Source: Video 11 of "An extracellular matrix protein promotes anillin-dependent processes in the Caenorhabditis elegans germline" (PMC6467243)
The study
The authors film germ cells in the gonads of living, anaesthetised young adult C. elegans hermaphrodites and test what the extracellular matrix protein Hemicentin (HIM-4) and the actomyosin scaffold protein anillin (ANI-1) do in germ cell division and in the organisation of the germline.

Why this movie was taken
It is the control for movies of the same markers after loss of HIM-4, ANI-1 or both. Controls in this study are worms fed bacteria carrying the empty vector L4440. Green is NMY-2::GFP, non-muscle myosin II, which the paper says is abundant in the rachis, the core of the gonad, and which was used to follow the cleavage furrow. Red is mCherry::HIS, a histone marker showing chromosomes. Single panel, green and red merged, single central plane by spinning disk confocal. The printed clock (min:s) runs from -00:10 to 06:20, about 10 s per frame; zero appears to be anaphase onset. No scale bar is visible.

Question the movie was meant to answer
In a control dividing germ cell, how do the chromosomes and the myosin signal change over time, and how fast does the furrow move in?

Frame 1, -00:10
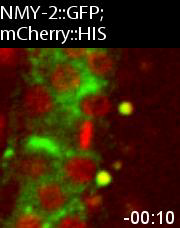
The germline here is a syncytium: germ cells sit around a shared cytoplasmic core, the rachis, and each normally stays connected to it through an opening stabilised by an actomyosin rim. A mitotic germ cell therefore has to build a second contractile structure, the cytokinetic ring, while already carrying this one. In animal cells generally, the anaphase spindle signals through RhoA to assemble actin and myosin II at the equator, and anillin links that ring to the membrane. This control sets the normal timing against which loss of HIM-4 or ANI-1 can be judged.

One germ cell is now in metaphase, just before anaphase. Its histone signal is packed into a single dense bar, a plate seen edge-on, whereas its neighbours have rounder, dimmer, interphase-like nuclei. The plate lies roughly along the gonad's length, so the spindle probably points across it, with one pole toward the rachis and one toward the gonad surface. NMY-2 is concentrated in bright bands and patches between the germ cells, probably the rachis lining, and is weak around the plate, with no equatorial band or ingression yet. The round bodies outside the germ cells shine in both channels, so they are probably autofluorescent rather than myosin-rich.

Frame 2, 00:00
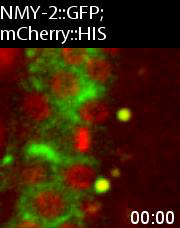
The germ cell is at, or just entering, anaphase: its histone bar has become thicker across the spindle axis and a little shorter, but has not split into two sets. This fits sister chromatids starting to part by less than the microscope can resolve, although a slight rotation of the plate could also broaden it, so the next frame has to confirm it. From other work, this step follows when the anaphase-promoting complex releases separase, which cuts the cohesin holding sisters together. Because C. elegans chromosomes are holocentric, attaching to microtubules along their length, the sisters should leave as two flat, parallel bars.

NMY-2 has not responded yet. It stays strong in the probable rachis lining and weak along the borders beside the plate, with no equatorial band or indentation. That is expected if the cortex is only now beginning to receive the anaphase spindle's signal. The neighbouring nuclei remain interphase-like, and the tissue shifts together, probably through slight movement of the worm.

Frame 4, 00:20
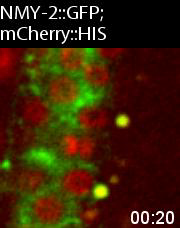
The germ cell is now clearly in anaphase: its single plate broadened over the first 10 s and by 20 s has resolved into two chromosome sets, confirming that the earlier thickening was separation rather than rotation. The sets are part-way apart, their centres separated by about half the width of a neighbouring nucleus. They part across the gonad, one toward the probable rachis and one toward the surface, as the plate's orientation predicted. They leave roughly side by side, as expected for holocentric chromosomes, probably driven by spindle elongation, though the spindle itself is unlabelled. The outer set looks dimmer, probably because the spindle tilts out of the focal plane rather than because it received less DNA.

NMY-2 still shows no convincing equatorial band or indentation. A thin streak lies on the border with the adjacent germ cell, near the outer set, but that border already carried myosin before the split, so it cannot be called a ring. Chromosome separation therefore precedes any visible furrowing here, leaving time for the spindle to signal to the cortex.

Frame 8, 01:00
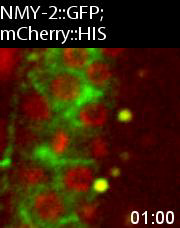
The germ cell has pushed its two chromosome sets far apart and is now in late anaphase, but it has not visibly begun to furrow. The sets' centres have gone from about half to almost one and a half nuclear widths apart, separating fastest until about 40 s and more slowly since. Relative to the neighbouring nucleus, both sets moved by similar amounts, the inner one toward the myosin-rich probable rachis lining and the outer one toward the gonad surface. This distance suggests strong spindle elongation, probably through microtubule sliding in the midzone, pulling at the poles, or both. The outer set has become dimmer and rounder, which still fits it leaving the focal plane.

NMY-2 along the lower cell border now forms a more continuous line from the rachis lining toward the surface. It spans much of the gap between the sets and stays flat. Because this signal has fluctuated and two cells share the border, it may be early equatorial recruitment, but no focused ring or ingression is visible yet.

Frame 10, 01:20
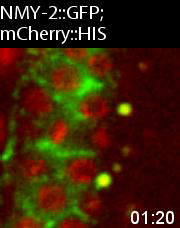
The germ cell's spindle is now elongating slowly, and myosin is building up mainly on one side of the cell. The two chromosome sets have moved only slightly further apart over these 20 s, to about 1.6 nuclear widths, so the slowing seen since about 40 s continues. The inner set is still a compact bar, so its chromatin has not visibly decondensed.

NMY-2 along the lower border has become brighter and thicker in two successive steps, still spanning much of the gap between the sets, while the inner patch beside it has not brightened. This strengthens the case for cortical recruitment, probably through RhoA activated by midzone and centralspindlin signals, although the neighbouring cell shares this border. The line has not bent or moved toward the spindle axis. The opposite border has no matching band, only a small, faint NMY-2 point at the corner of the neighbouring nucleus, at the tip of the rachis-like strand. It faces the space between the sets, so it could be the start of recruitment on that side, but it is barely brighter than the strand. Myosin is therefore probably accumulating before it is focused into a ring, and furrowing has not visibly started 80 s after anaphase onset.

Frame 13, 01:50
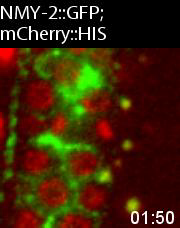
The germ cell is probably focusing myosin at its equator on the side opposite the one highlighted earlier. The faint NMY-2 point there, beside the neighbouring nucleus, brightened step by step to 01:40 and by 01:50 is a compact, bright spot facing the gap between the chromosome sets. That is where one side of a cytokinetic ring would appear in cross-section. It could instead be part of the nearby rachis lining, and it has not clearly moved inward.

The lower border's line also kept brightening until 01:40, so both sides were gaining myosin together. Its outer half then looks thinner and patchier at 01:50, but that is a single-frame change that coincides with the largest focal shift so far, as does the sharp gain in the large NMY-2 patch, so neither need report movement of myosin.

The same shift reveals the outer chromosome set as a bright, compact bar, showing its dimness was largely a focus effect. Both sets remain condensed and move apart by a further eighth to a sixth of a nuclear width in these 30 s. The spindle is thus probably still lengthening slowly while myosin gathers, and furrow ingression is still unproven.

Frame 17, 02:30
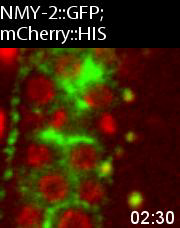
The germ cell is probably loading myosin onto its equator from both sides, but it is not yet visibly constricting. On the lower border, the outer part of the NMY-2 line brightened step by step from thin and patchy to thick and continuous, passing its level from before the focal shift at 01:50. It now faces the middle of the gap between the chromosome sets, opposite the compact spot on the other border. This pairing is what a ring cut in cross-section would give. Still, the line is much broader than a focused furrow, and the spot could belong to the rachis lining.

The spot and the line remain about as far apart as before. A faint myosin haze reached inward from the spot around 02:10 but faded, so it does not establish ingression. The two sets separated by about another seventh of a nuclear width and still look condensed, which suggests that slow spindle elongation overlaps with loading. In this plane, the control cell therefore shows a long loading phase, with no measurable closure 150 s after anaphase onset.

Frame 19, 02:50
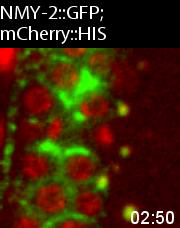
The germ cell seems to be condensing its equatorial myosin into more compact pieces, without measurably narrowing its middle. The outer part of the lower NMY-2 line has shortened and thickened, and now bows slightly toward the dividing cell, separated from the inner patch by a clearer gap. The opposite spot is rounder and more distinct from the myosin strand above it. Both still face the middle of the gap between the chromosome sets, which strengthens the reading of a ring cut in cross-section, probably through myosin pulling cortical actin together.

The bow is not yet a furrow: the line also follows the curve of the neighbour's nucleus, and a small focus change could alter its apparent length. Spot and line remain about as far apart as at 02:30, although the tissue as a whole shifted along the gonad. The chromosome sets barely separate further and stay condensed. So in this plane, myosin compaction at 170 s still precedes visible closure.

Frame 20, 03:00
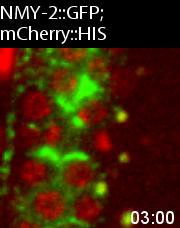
The germ cell holds its equatorial myosin on both sides but has made no measurable progress in closing. Over these 10 s the tissue slid along the gonad. Once that shared movement is set aside, the NMY-2 spot and the opposite line remain about as far apart as before, so neither side can be said to have ingressed.

The compaction I described at 02:50 has not continued. The lower line is no shorter, the gap to its inner neighbour has narrowed so that the two nearly meet, and the spot has lengthened toward the strand above it. That probably means the putative ring is still mechanically and spatially close to the rachis myosin, though a small focus change could produce the same look.

The two chromosome sets gain almost no distance in this step, so any spindle elongation is now very slow, though 10 s is too short to say that it has stopped. The inner set looks dimmer and less sharply edged, which could be early decondensation, but one frame cannot separate that from defocus, and the outer set remains compact.

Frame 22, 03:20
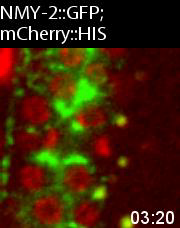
The germ cell is still loading and probably thickening its equatorial myosin, with no closure I can measure by 200 s. The outer part of the lower NMY-2 line keeps its length but becomes thicker in the middle, so its inner face now peaks toward the gap between the chromosome sets. A contractile band starting to draw the membrane inward could look like this, but the rounded neighbouring nucleus beneath it and a small focus change could also contribute. The opposite spot is a little smaller and does not advance beyond the shared tissue drift, so any narrowing is within measurement error.

The inner chromosome set is again a well-defined bar, so its blurring at 03:00 was probably defocus rather than early decondensation. Both sets remain compact and are now almost two nuclear widths apart, having crept only a few hundredths of a width further in these 20 s. Most spindle elongation has therefore taken place before any visible closure, although a slow remainder continues.

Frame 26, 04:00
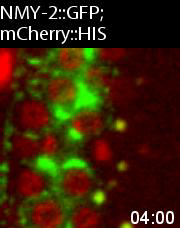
The germ cell now appears to have begun furrowing, and unevenly. Once the shared tissue drift is set aside, the NMY-2 spot has moved about an eighth of a nuclear width toward the opposite line, pulling clear of the rachis-like strand above it, while the line has hardly advanced. Their centres come about a tenth closer over 40 s and their facing edges about a fifth to a quarter closer, in small, steady steps up to 03:50. The change is modest, but its steadiness and the spot's departure from the strand and the neighbouring nucleus support real ingression, probably actomyosin pulling in the membrane.

The line stays arched over the adjacent nucleus, so its side may be slower, perhaps because of its neighbour or nearby rachis myosin, though this single plane cannot show why.

The chromosome sets drift only about a twentieth of a nuclear width further apart, so the spindle is nearly at its full length as furrowing starts. The outer set is broader, rounder and less intense, and the inner one looks rounder and mottled, which may mark early decondensation as telophase begins, although defocus could contribute.

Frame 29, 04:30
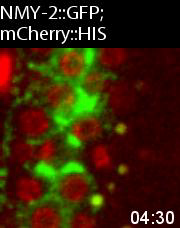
The germ cell's furrow continues to narrow, still slowly, and the lower side now contributes. The NMY-2 spot and the opposite line end about a tenth of a nuclear width closer centre to centre than at 04:00, at a steady pace through these 30 s. Their facing edges close proportionally more, by about a sixth. After allowing for tissue drift, both sides seem to advance slightly. The line keeps its length but thickens into a dome over the neighbour's nucleus, so part of the narrowing may be myosin accumulating rather than membrane moving in. This fits a ring whose myosin grows denser as it pulls, though the step is small enough to need the next frames.

The spot has not moved farther from the rachis-like strand, so the strongly one-sided closure at 04:00 does not continue through this step.

The chromosome sets end just over two nuclear widths apart, only slightly more than at 04:00. The outer set stays broad and goes on dimming, which fits slow decondensation, whereas the inner set is again an elongated, well-defined bar, so its rounding at 04:00 was probably a focus or tilt effect.

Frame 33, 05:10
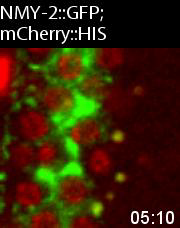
The germ cell is now unmistakably furrowing, and closure is accelerating. The gap between the facing NMY-2 edges shrinks from about half a nuclear width to less than a fifth, mostly after 04:50, and fainter myosin now bridges what remains. This confirms the pairing as two sides of a cytokinetic ring.

Ingression is again uneven. Relative to the neighbouring nuclei, the spot's leading edge advances about two to three times as far as the line's. The spot stretches inward while its rear stays beside its neighbour, probably because myosin lines the infolding membrane as well as its tip. The line has become a wedge aimed at the spot. Its slower advance could reflect tethering to nearby rachis myosin, though that is a guess. Uneven closure is not unusual in itself: in the one-cell C. elegans embryo one side of the ring normally leads, and this requires ANI-1 (PMC12013513).

The chromosome sets stay equally far apart but round up, and the outer one shows a dimmer centre from about 04:50 onward. This is better evidence for telophase decondensation than earlier blurring, with nuclei probably re-forming as the furrow closes.

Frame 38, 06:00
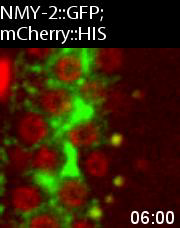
The germ cell's furrow now closes in this plane, and the daughter nuclei re-form on either side. The two NMY-2 edges join through a narrow neck by 05:20, and the neck thickens until about 05:40, leaving a continuous column between the daughters. Visible ingression therefore occupies roughly the last two minutes of a 320 s process, with about half of it in the final 30 s. The column then barely changes, while its base narrows and separates more clearly from the rachis-like patch beside it, probably as myosin gathers along the new partition or redistributes.

Joined signal is not proof of abscission: this bright myosin could hide a small opening or a remnant ring. In this germline, other work suggests that the ring closes toward the rachis without abscission, and that the retained midbody ring may become one daughter's new rachis bridge, a model still to be tested (PMC9669650). The ring's fate cannot be read here.

Both chromosome sets enlarge, dim and become mottled, the outer with a darker centre. Sustained over several frames, this supports decondensation and nuclear re-formation rather than defocus.

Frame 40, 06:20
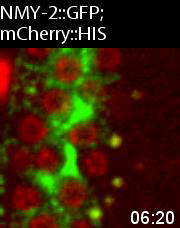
The germ cell has essentially finished closing its furrow in this plane and holds the result. The NMY-2 column between the daughters keeps its length and wedge-shaped base, and the small change at its neck is no larger than frame-to-frame variation. Myosin has thus persisted for about a minute after the two sides joined. That fits a ring maintained or only slowly dismantled, but the bright signal could hide turnover, a small opening or incomplete abscission.

The daughter nuclei stay about equally far apart. The outer one looks slightly larger and rounder, with mottled chromatin, continuing the probable decondensation, while the inner one barely changes. The large myosin-rich patch nearby alters its outline only modestly, which a focus shift could explain.

For this control cell, then, most chromosome separation is over within about 80 s and the remainder is slow. Equatorial myosin builds up from about 01:00 to 03:00, and narrowing takes the following two minutes or so, fastest in the last 30 s before the edges join around 320 s. One plane of one cell cannot give a full ring-closure rate.

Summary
This control germ cell must divide while remaining part of a syncytium whose cells share the rachis and already have NMY-2-rich borders. Its chromosomes form a metaphase plate at -00:10, have split by 00:20, and then move apart across the gonad. They separate fastest until about 00:40, are about 1.6 nuclear widths apart by 01:20 and 1.9 by 03:00, and creep to just over two by 04:30. Myosin follows: NMY-2 rises along one border from about 01:00, a compact spot forms on the opposite border by 01:50, and by 02:50 spot and arched line face each other across the equator, the probable cut faces of a cytokinetic ring. Steady narrowing begins soon after 03:20 and is convincing by 03:50, and closure speeds up after about 04:30 to 04:50. The two sides join by 05:20, and a dense NMY-2 column persists between the daughters at 06:20. Meanwhile both chromosome bars become round, mottled nuclei. Probably the anaphase spindle signals through RhoA, and actomyosin tension then pulls in the membrane, but neither was labelled.

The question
The movie answers this partly. The chromosome sequence is clear: plate (-00:10), separated bars (01:20, 02:50), rounded daughter nuclei (06:20). The myosin sequence is also clear from 02:50. Recruitment before that is probable, since both borders brighten over several frames, but the borders are shared and the focus shifts at 01:50.

The gap between facing NMY-2 edges stays near 0.9 nuclear widths from 02:50 to 03:20, falls to a little over 0.5 by 04:30, is below 0.2 by 05:10 and is closed in this plane by 05:20. That is roughly 0.25 to 0.3 nuclear widths per minute at first, then about 0.7 to 0.8 after 04:30. These rates are rough: there is no scale bar, they shift with where the edge of the signal is drawn, part of the change may be myosin thickening, and one plane of one cell cannot show full ring closure or abscission.

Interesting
1. Paired equatorial myosin is present about a minute and a half before clear narrowing, and closure then accelerates. The ring may need to build tension against syncytial neighbours. In the one-cell embryo, ring myosin builds up through positive feedback as the ring closes, but there this keeps the overall rate roughly constant (PMC6063732). The delay is fairly certain here, its cause a guess. Imaging anillin and active RhoA in volumes, with laser cuts to measure tension, would test it.

2. The spot advances about two to three times as far as the line during late closure (04:30 to 05:10). Attachment to a neighbour or the rachis lining may hold one side back, though ring tilt is an alternative. So is the one-sided closure that needs ANI-1 in the one-cell embryo (PMC12013513), which makes the ANI-1-depleted movies a useful comparison. I am moderately sure of the asymmetry. Three-dimensional imaging with a membrane marker, and cutting nearby rachis myosin, would separate these.

3. The NMY-2 column lasts about a minute after joining, while the daughters lie toward the probable rachis and the gonad surface. A retained ring could give one daughter its own rachis connection, as has been proposed but not yet shown for this germline (PMC9669650). Persistence is clear, this role speculative. Longer movies, photobleaching of NMY-2 and a diffusible photoactivated protein would test stability and connection.

